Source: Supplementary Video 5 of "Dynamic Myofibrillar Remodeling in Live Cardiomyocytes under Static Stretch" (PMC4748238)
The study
The authors culture single ventricular heart muscle cells from 3-day-old Sprague-Dawley rats for 5 days in collagen-coated microgrooves (20 µm wide and deep) on an elastic PDMS membrane. They stretch the membrane by about 6% along one axis, hold it, and film the living cells to study how sarcomeres and myofibrils behave under sustained load.

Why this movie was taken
It images mitochondria together with sarcomeres in one stretched cell. Cyan is the label-free second harmonic generation signal from sarcomeric myosin (A-bands); red is mitochondria labelled with MitoTracker Red, seen by two-photon fluorescence in the same scan. The cell beats, so each image is reconstructed from scans in the relaxed (diastolic) phase. One merged panel, single focal plane, one image every 10 min. The printed clock, read as hours:minutes after stretch, runs from 00:10 to 01:50. A yellow arrow in some frames marks a site chosen by the authors. No scale bar is visible; whether the stretch was longitudinal or lateral is not stated.

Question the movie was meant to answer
Do the distribution, shape and amount of mitochondria, and the sarcomere pattern, change during sustained stretch, and if so where and when?

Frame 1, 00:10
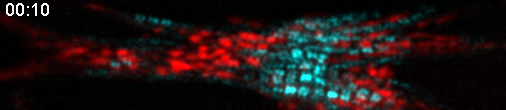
A neonatal rat ventricular myocyte is bearing a held stretch of about 6% while it keeps beating, ten minutes into the load. Its myofibrils are chains of sarcomeres in which myosin heads pull on actin, while titin and the Z-discs carry passive tension. Mitochondria supply most of the ATP for contraction and calcium pumping, so they normally pack close to the myofibrils. The experiment asks whether sustained load rearranges either partner.

The myosin second harmonic signal, which needs ordered thick filaments, shows contractile material concentrated in one broad region of the cell. There, neighbouring myofibrils hold their A-bands in register as transverse bands, and thinner striated myofibrils run out into the tapering arms. MitoTracker-labelled mitochondria crowd the adjoining, myosin-poor stretch of the cell as round bodies and short rods, with one larger mass that is probably several unresolved organelles. In the arms they lie in rows alongside myofibrils. This uneven partition is probably typical of an immature myocyte; adult cells interleave the two far more regularly.

Sarcomere order is therefore intact where myosin is plentiful. Without a pre-stretch image, I cannot say what the stretch has already altered, and a single plane may miss myofibrils above or below.

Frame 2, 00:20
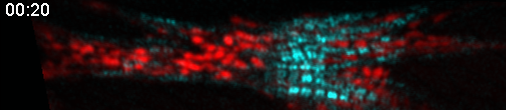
The myocyte and the membrane beneath it are both about 6% shorter along the cell's long axis than ten minutes ago. Mitochondria and A-bands in the arms on both sides lie closer to the dense region, A-bands within that region crowd together, and cell width barely changes. Fixed marks on the membrane beside the cell close up by a similar amount. Contraction, or a scan taken in incomplete relaxation, should leave those marks nearly in place, so the held stretch was probably partly lost, or the image scale changed along this axis; the movie cannot tell which.

The contractile architecture survives this. The A-bands remain in transverse register and the strong ones along one margin can still be matched one to one, with no sign of thick filaments disassembling or of new sarcomeres.

In the myosin-poor region, the large mitochondrial mass now resolves into several touching bodies, which supports the earlier guess that it was a cluster; fission cannot be claimed from two images. Faint A-bands show more clearly between the mitochondrial groups, more likely from a small focus change than from assembly.

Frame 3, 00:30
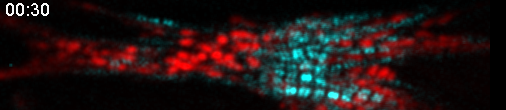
The myocyte regains its length, with myofibrils and mitochondria carried together. Along the long axis the cell is about 8% longer than at 00:20: A-bands spread apart in the dense region and in both arms, mitochondria travel outward with them, and many keep their neighbours, including a stacked pair and the cluster below it. Marks on the membrane beside the cell move apart by the same proportion, so the cell followed its substrate, or the image scale was restored; it did not lengthen on its own. Progressive shortening is ruled out, and motor-driven transport is not needed, since it would scatter individual organelles and leave the membrane marks still.

Within the cluster, one small body now abuts its elongated neighbour; contact or overlap in the plane is enough to explain that, without fusion.

The strongest marginal A-bands persist in register, and fainter ones farther along the same margin become clearer, while those between mitochondrial groups fade. Such opposing changes fit refocusing or tilt better than sarcomere assembly and loss. The forked arm tip, hidden at 00:20 by a shift of the imaged area, is back in view, so it is no evidence of outgrowth.

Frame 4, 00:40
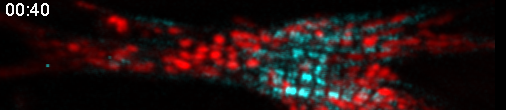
A bright, bent mitochondrial body, about one and a half sarcomeres long, now lies beside the thin myofibril of one arm, in a space that held almost no MitoTracker signal ten minutes ago. New mitochondria are not built this quickly, so an existing organelle or small clump has probably entered the plane, either by rising from another depth or by transport along microtubules. The images cannot separate these, and its bend could mark two touching organelles. Another strong body appears near the lower margin of the myosin-rich region, while mitochondria in the outer part of the myosin-poor arm dim. Such mixed gains and losses suggest exchange between depths rather than a change in total amount.

In the main cluster, the mitochondria read more as separate round bodies, probably from loosening or refocusing; no fission can be traced.

The strongest marginal A-bands remain in register. Fainter striations in the arm blur as its mitochondria dim, which fits a focal change better than thick-filament loss.

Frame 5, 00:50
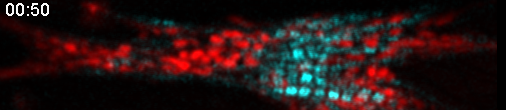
The bent mitochondrial body that appeared in the arm ten minutes ago has already left its site beside the thin myofibril. A smaller, rounder body now lies about two sarcomere lengths farther out, with a faint, rounded MitoTracker haze beside it. If the small body is the same organelle, microtubule motors could easily cover that distance in ten minutes, but a faint streak was already nearby, so a different mitochondrion coming into focus is equally possible. The signal around the side branch has not fallen back to its level before 00:40, so the visitor may have moved or sunk rather than gone.

In the myosin-poor arm, the mitochondria that had dimmed are bright again, and the central cluster reads as closely packed, touching bodies. This reversal supports exchange between depths and argues against lasting loss or fission.

The marginal myofibril now shows its A-bands in sequence farther along the cell, where a bright mitochondrion had dominated and has since dimmed. These A-bands were also visible at 00:30, and the older ones keep their register, so pre-existing sarcomeres came back into view rather than being newly assembled.

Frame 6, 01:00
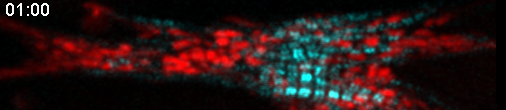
Within the central cluster, the mitochondria slide past one another while the sarcomeres beside them hold still. An elongated body, or two touching ones, now lies directly over a round neighbour that had sat beside its end. If these are the same organelles, they moved in opposite directions, each by less than half a sarcomere length. Image misalignment would carry everything the same way, so this is probably local rearrangement: either jostling by the beat, in a region with few myofibrils to hold organelles in place, or short motor-driven steps. A tilt that swaps neighbouring depths remains possible. Other bodies in the cluster dim or brighten without a traceable division or merger.

The marginal A-bands keep their positions and register, and the ones that came into view farther along at 00:50 persist with nearly the same strength, as expected for established sarcomeres. The rounded MitoTracker haze near the small side branch spreads to nearly twice its area, probably from mitochondria at another depth.

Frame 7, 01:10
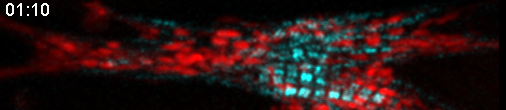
The mitochondria of the central cluster begin to lose their separate outlines, while the sarcomeres beside them stay anchored. The bright bodies dim and the dark gaps between them fill, so fewer can be resolved than at 01:00. Because nearby A-bands keep their sharpness, this is not general blurring; the organelles probably crowd, tilt or leave the plane locally.

One bright round mitochondrion at the cluster's inner side disappears from its site, and a strong, slanted body now lies about one sarcomere length farther toward the myosin-poor arm. It could be the same organelle displaced and tilted, or a neighbour brought into focus. It runs into adjacent bodies to form a bent mass, but contact or overlap explains this without fusion. The stacked pair barely moves while a rod farther out seems to shift outward. Such unequal displacement does not fit simple misalignment; the beat probably shifts organelles loosely held where myofibrils are sparse. Dimming in the lower cluster therefore need not mean lost mitochondria or membrane potential.

The strong marginal A-bands keep their register, and fainter ones toward the opposite arm sharpen again, supporting refocusing over assembly.

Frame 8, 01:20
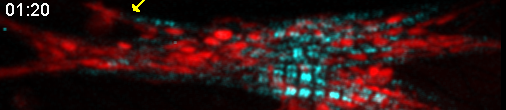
The central cluster loses distinctness faster than before, as its mitochondrial bodies dim and merge into an even glow, while neighbours along its edge keep shifting independently. In the stacked pair, the smaller member slides about half a sarcomere length toward the myosin-poor arm while its larger partner moves less and becomes shorter and thicker. A neighbouring round body stays almost in place but now looks slanted. Different movements among close neighbours point to local sliding and tilting, although true rounding of the larger organelle is possible. The bent mass seen at 01:10 has lost its outline, so it was probably touching bodies rather than a fused mitochondrion.

The authors' arrow marks the outer end of a thin myofibril near the side branch. Its A-bands are stronger and trace more continuously toward that tip, as expected if sarcomeres were being added there, but weak myosin signal was already present beyond the last clear A-band, so alignment or refocusing of existing filaments remains possible. The strong marginal A-bands keep their register, and marks on the membrane stay sharp, so a large focus shift across the field is unlikely.

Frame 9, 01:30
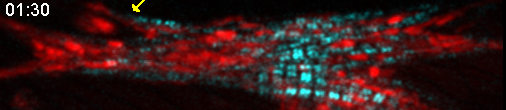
Striated myosin signal strengthens across the myosin-poor part of the cell, including the strip under the blurred mitochondrial cluster, while the dense region's A-bands hardly change in strength. Myofibrils there have probably come into the plane as bright mitochondria left it, though better alignment of thick filaments is possible. The myofibril at the authors' arrow shares in this, with stronger, more separate A-bands near its tip, so its change cannot be read as sarcomere addition alone.

A large mitochondrial body, about one and a half sarcomeres long, comes into view beside the side branch, where only a MitoTracker haze lay ten minutes ago. One organelle or a tight clump has probably risen or tilted into the plane, rather than new mass being made. In the adjoining arm, a short rod lies about half a sarcomere farther out while a rounder body shifts slightly inward, probably by local sliding. On the other side of the dense region, a mitochondrial mass shrinks abruptly to one round body. Gains and losses thus remain mixed, and a rising glow from the membrane beside the cell means not all the added MitoTracker signal is mitochondrial.

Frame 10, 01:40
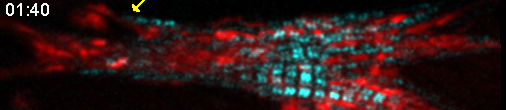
The central mitochondrial cluster reaches its least distinct state, a dim and nearly even glow in which few bodies can be separated, while faint A-bands around it persist. The bright organelles have probably left the plane or dispersed; weaker membrane potential could also dim MitoTracker, and the movie does not report it.

Mitochondria in the outer part of the myosin-poor arm slide in opposite directions. If its identity holds, one compact rod moves about one sarcomere length toward the arm's end, past a small body that shifts slightly inward. Along the lower edge, a mitochondrial row loses its outer part, leaving a slanted body beside myosin signal. Such unequal motion does not fit simple misalignment; motor-driven steps or jostling by the beat, with tilting, are more likely. The large body beside the side branch dims, while signal strengthens within and below the dense region, so losses are again partly matched by gains.

The established A-bands at the authors' arrow stay in place. A weak myosin signal now extends beyond the outermost of them, where an added sarcomere would lie, but it is too faint to call. The strong marginal A-bands remain in register.

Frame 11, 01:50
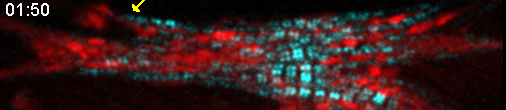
Striated myosin spreads further through the myosin-poor part of the cell, with rows of A-bands now clear along its lower edge and around the cluster, while the dense region's strength is unchanged. The arrowed myofibril gains a distinct outer A-band about one sarcomere beyond the last one established, where only weak signal lay at 01:40. This suits terminal sarcomere addition, but the general gain nearby means existing filaments may simply have become visible.

Mitochondria in the arm regroup again. A bright elongated body comes into view where only a haze lay, and meets a small, tilted body; the rod nearby drifts outward by a fraction of a sarcomere. The slanted body by the lower myofibril gives way to a longer, dimmer row with A-bands showing through, so the row's loss at 01:40 was reversible. Diffuse MitoTracker signal rises in the arm and also over the membrane outside the cell, so part of it is not mitochondrial.

The marginal A-bands remain in register, although one near the end weakens while another farther along strengthens. Over 100 minutes, then, mitochondria shift locally around a stable sarcomere core. Net change in their amount is not established, and without an unstretched control, stretch cannot be named as the cause.

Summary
A neonatal rat ventricular myocyte keeps beating under a held stretch. Its sarcomeres generate and bear tension, and mitochondria supply most of the ATP. The cell is unevenly partitioned: myosin A-bands lie in register in one dense region, while MitoTracker-labelled mitochondria crowd the adjoining myosin-poor part and line the arms. At 00:20 the cell and marks on the membrane are about 6% shorter along the cell axis, and both recover by 00:30; a brief loss of stretch or a scale change would do this. After that, length holds within about 1% and the strong A-bands keep their positions and register. Mitochondria are more mobile. Distinct bodies in the central cluster persist to 01:00, lose their outlines from 01:10, and are a dim, nearly even glow by 01:40. From 01:30 striated myosin signal strengthens across the myosin-poor region, reaching about twice its 01:00 level by 01:50, while the dense region stays unchanged. MitoTracker signal appears beside the side branch at 00:40 and stays raised, although individual bodies there come and go.

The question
The movie answers partly. Mitochondrial distribution changes in the myosin-poor region and near the side branch (compare 00:10, 00:40, 01:00 and 01:40). Apparent shape changes too, from separate bodies to a smooth glow, but touching, tilt and depth prevent calling this fusion. Amount is unresolved: one plane shows mixed gains and losses, and much of the rising haze also lies over the membrane outside the cell. The core sarcomere pattern is stable throughout. Peripheral A-bands strengthen at 01:30–01:50, especially at the arrow, compatible with maturation or addition but also with myofibrils entering the plane. Membrane marks and core A-bands stay sharp, so a large focus shift of the whole field is unlikely; local depth changes are not excluded. Without an unstretched control or pre-stretch image, none of these changes can be attributed to stretch.

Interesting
First, the arrowed myofibril gains an outer A-band about one sarcomere beyond its former end, weak at 01:40 and distinct at 01:50, while its older A-bands stay in place. This could be terminal sarcomere addition; confidence is low, because myosin signal rises across the neighbouring region too. Z-stacks with tagged α-actinin, with and without stretch, would test it.

Second, the central cluster's bright mitochondria fade as A-bands emerge around them. Myofibrils replacing mitochondria in the plane seems likeliest; falling membrane potential could also dim the dye. I am confident of the in-plane change, not its cause. Volumetric imaging with a potential-independent mitochondrial tag would separate these. A mitochondrial group on the far side of the dense region, growing until 01:20, likewise drops to mainly one round body by 01:30.

Third, close mitochondrial neighbours move unequally where myofibrils are sparse, perhaps because less myofibrillar scaffolding confines them; architectural constraint is thought to limit mitochondrial movement in adult cardiomyocytes (PMC3650619). I am moderately sure of the local motion, but not its cause. Photoactivated mitochondria could be tracked with microtubules depolymerised or beating blocked.

